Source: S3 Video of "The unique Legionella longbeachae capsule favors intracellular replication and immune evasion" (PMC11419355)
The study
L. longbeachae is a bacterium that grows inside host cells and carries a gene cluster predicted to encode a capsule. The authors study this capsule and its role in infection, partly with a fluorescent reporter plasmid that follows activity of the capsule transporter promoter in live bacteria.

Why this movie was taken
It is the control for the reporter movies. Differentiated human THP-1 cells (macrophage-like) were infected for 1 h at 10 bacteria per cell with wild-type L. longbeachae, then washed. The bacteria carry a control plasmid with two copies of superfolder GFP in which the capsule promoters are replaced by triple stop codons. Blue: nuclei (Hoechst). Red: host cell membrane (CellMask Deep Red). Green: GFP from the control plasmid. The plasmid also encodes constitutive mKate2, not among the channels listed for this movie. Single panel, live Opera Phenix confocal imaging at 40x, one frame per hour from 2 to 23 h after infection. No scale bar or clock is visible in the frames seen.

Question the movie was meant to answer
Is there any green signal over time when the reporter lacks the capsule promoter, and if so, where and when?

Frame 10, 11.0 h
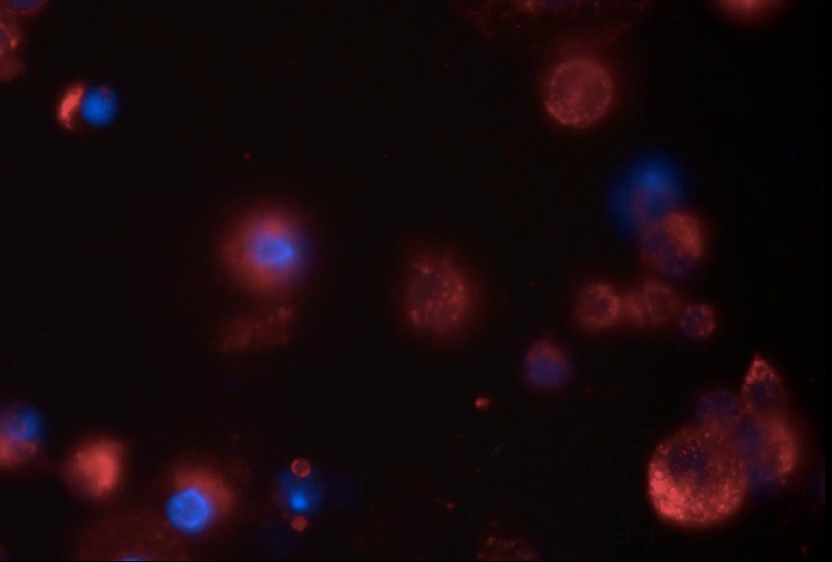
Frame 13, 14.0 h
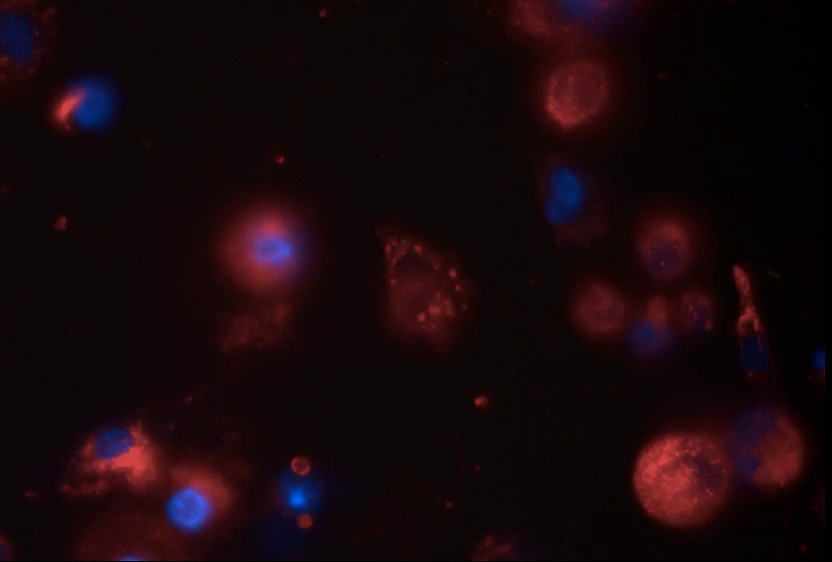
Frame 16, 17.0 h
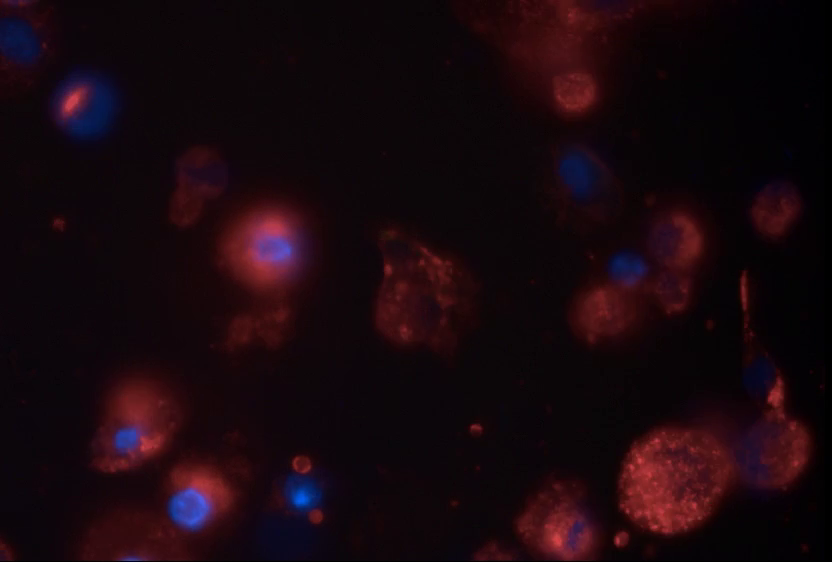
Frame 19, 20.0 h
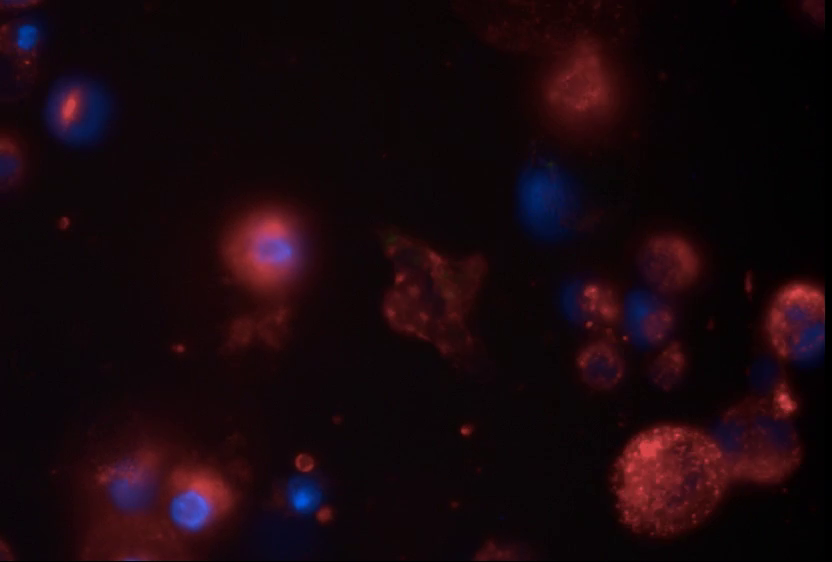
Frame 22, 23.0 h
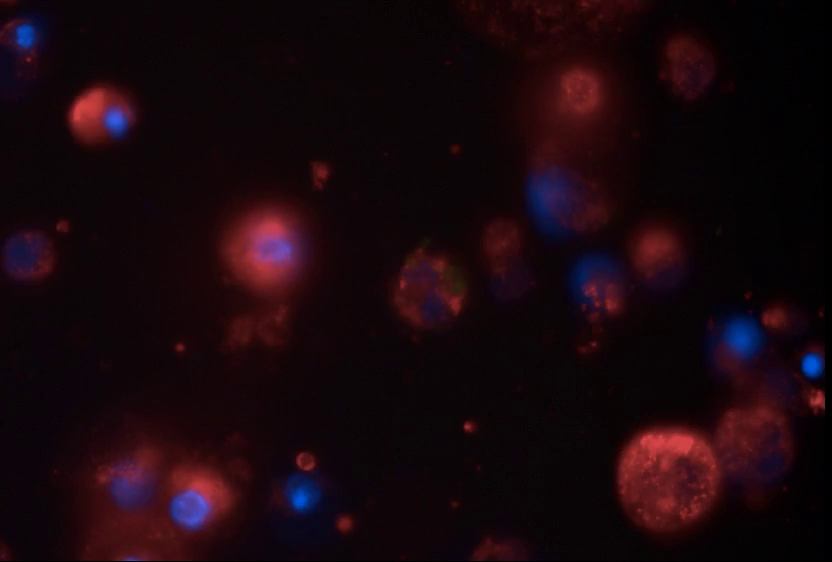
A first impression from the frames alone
The host cell grows a long-lived point along its bacterial filament. Seen: the cell is round until 12 h, sends out a narrow CellMask-positive extension within one hour at 13 h, keeps a pointed margin on that side for most of 14-22 h, then rounds up at 23 h. My earlier notes place a bright filament there by 14 h, after it had already lengthened by 10 h. Inference: a stiff, elongating intracellular filament could push out or hold the host margin, or the filament could simply slide into an ordinary actin-driven protrusion. Rounding at 23 h, with the bacteria in compact masses, would then mark collapse or fragmentation of the filament, or early host failure. A filament shaping its host macrophage would be worth describing.

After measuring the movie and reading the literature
Infected macrophage spreads and a bacterial filament follows
In one infected macrophage a point appears at 13 hours, before the long bacterial filament inside has reached that spot, and three neighbours with no visible bacteria also make lasting points, so the filament probably moved into the new space rather than making it.

The question is whether a long bacterial filament shapes its host macrophage. The decisive tests (actin marker, imaging faster than hourly, an uninfected well, many infected cells) cannot be run on these files. What follows rests on one cell, with three spindle cells as comparison.

S4 shows the same field with zero shift, so subtracting S3 isolates the bacteria. One short rod at 3 h becomes a long jointed rod or chain by 9-12 h. At 13 h the cell shows an upper-left process: tip radius goes from 55 to 86 px, stays at 66-87 px to 22 h and is 45 px at 23 h. Frame 23 duplicates frame 22, so the rounding is one time point.

The causal reading is not supported. First, order: mKate2 inside the cell is 44-49 px behind the tip at 13 h, 17-33 px at 14 h, and reaches the tip zone about 16 h. The filament lengthened about 5 px while the tip moved about 30 px. Second, direction: the two are aligned at 13 h, but the filament then swings to 147-165 deg while the point stays at 116-129 deg. A blurred shoulder at that bearing existed from 5 h, and focus or spreading changed around 12-14 h. Third, comparison: three of three spindle cells examined without visible bacteria hold points, one in this field from about 9 to 20 h, one in the second field throughout, one there from about 14 h. Of two heavily infected cells, one has a host point; the other, possibly dying, has none.

Against my reading: filament and process matched within about 3 deg at 13 h; a dim rod lay in the neck then; the loosest threshold puts mKate2 3 px from the tip, though this is a separate clump; at 21-22 h the tip ratio is back in its earlier range; and bacteria fill two corners late. Passive propping after 16 h remains possible.

The best account is a spreading macrophage with an ordinary protrusion that the bacteria move into (about 75%). Order and angle are seen; the host-driven mechanism is inference. A clump near the tip at 13 h may have attracted the process or may be drifting.

Fig 3B prints this cell at 22 h as a GFP-negative control, and I found no comment on its shape. Infected THP-1 macrophages are known to make pseudopods lasting hours, filaments of other bacteria are reported to distort hosts, and filamentous L. pneumophila enters macrophages. I score this low.

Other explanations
(a) Bacteria passively hold or sharpen an existing corner from about 16 h: about 15%. For: bacteria sit at the tip from 16 h, and a bar still protrudes at 23 h. Against: three cells without visible bacteria hold points as long or nearly so, and the chain is bent by 21-22 h while the corner stays.
(b) The filament actively pushes out the point at 13 h: about 5%. For: it is aligned within about 3 deg in that one frame. Against: it is 44-49 px short of the tip and grew about 5 px while the tip moved about 30 px. A fast push between hourly frames is not excluded.
(c) The cell reaches for a bacterial clump: an out-of-focus clump lies just beyond the tip at 13 h, absent there at 12 h and gone at 14 h. This would be a trigger within the main explanation. Cannot tell: bacteria drift, and the authors' reply says bacteria with a 'tail' are extracellular and out of focus.
(d) Focus change alone (within the remaining 5%): it explains part of the suddenness, since sharpness roughly triples, but not the several later corners.
(e) Filament collapse or host failure at 23 h: one time point, untested.

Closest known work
Nearest: PMC12402336 (passages opened). THP-1 macrophages with Salmonella change from round or fusiform to cells with dendrite-like pseudopods kept for several hours; LPS/TLR4, actin and vimentin. Same: long-lived points on infected THP-1 cells. Differs: other bacterium, branched and longer pseudopods, no filament reported in the passages I read. Left as new: nothing firm beyond one L. longbeachae example.
PMC8816909 (passages opened): Bordetella atropi filaments push lateral membranes in nematode gut; its discussion cites Yersinia pestis filaments making protrusions in the macrophage membrane and Salmonella filaments elongating melanocytes. So the idea that a filament shapes its host is already in print. Differs: no Legionella in the passages found.
PMC3407133 (passages opened): filamentous Y. pestis in macrophages, 6% of bacteria, mean 6.8 um; my word search did not return the protrusion statement attributed to it.
PMC5943596 (passages opened): filamentous L. pneumophila enters macrophages and epithelial cells and fragments inside; host wraps concern entry. Differs: here a short rod lengthens inside the cell.
Opening seen only: PMC4633105 (Y. pestis filaments).

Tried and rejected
The 8-9 h outlines merge with a neighbour at the 15-25% thresholds and were not used (6 h also merges at 15%); at 40% they are clean. The 40% threshold loses the dim tip at 16-18 h (ratio 0.97-1.00). The 15% threshold picks up the clump beyond the tip at 13 h (3 px). Automatic S1/S2 spindle length jumps between about 133 and 310 px because touching cells merge or the outline breaks; only presence of the cell and lack of bacteria are used. The S3 spindle width profile was contaminated by neighbours, so its duration was read by eye, and another cell crosses it at 18 h. Bacterial 'length' and axis after about 16 h include side-by-side bacteria and glow. The infected S1/S2 cell is a weak comparator: its nucleus condenses by 14 h and its membrane is faint. Whether the filament is one undivided cell or a chain is unsettled.

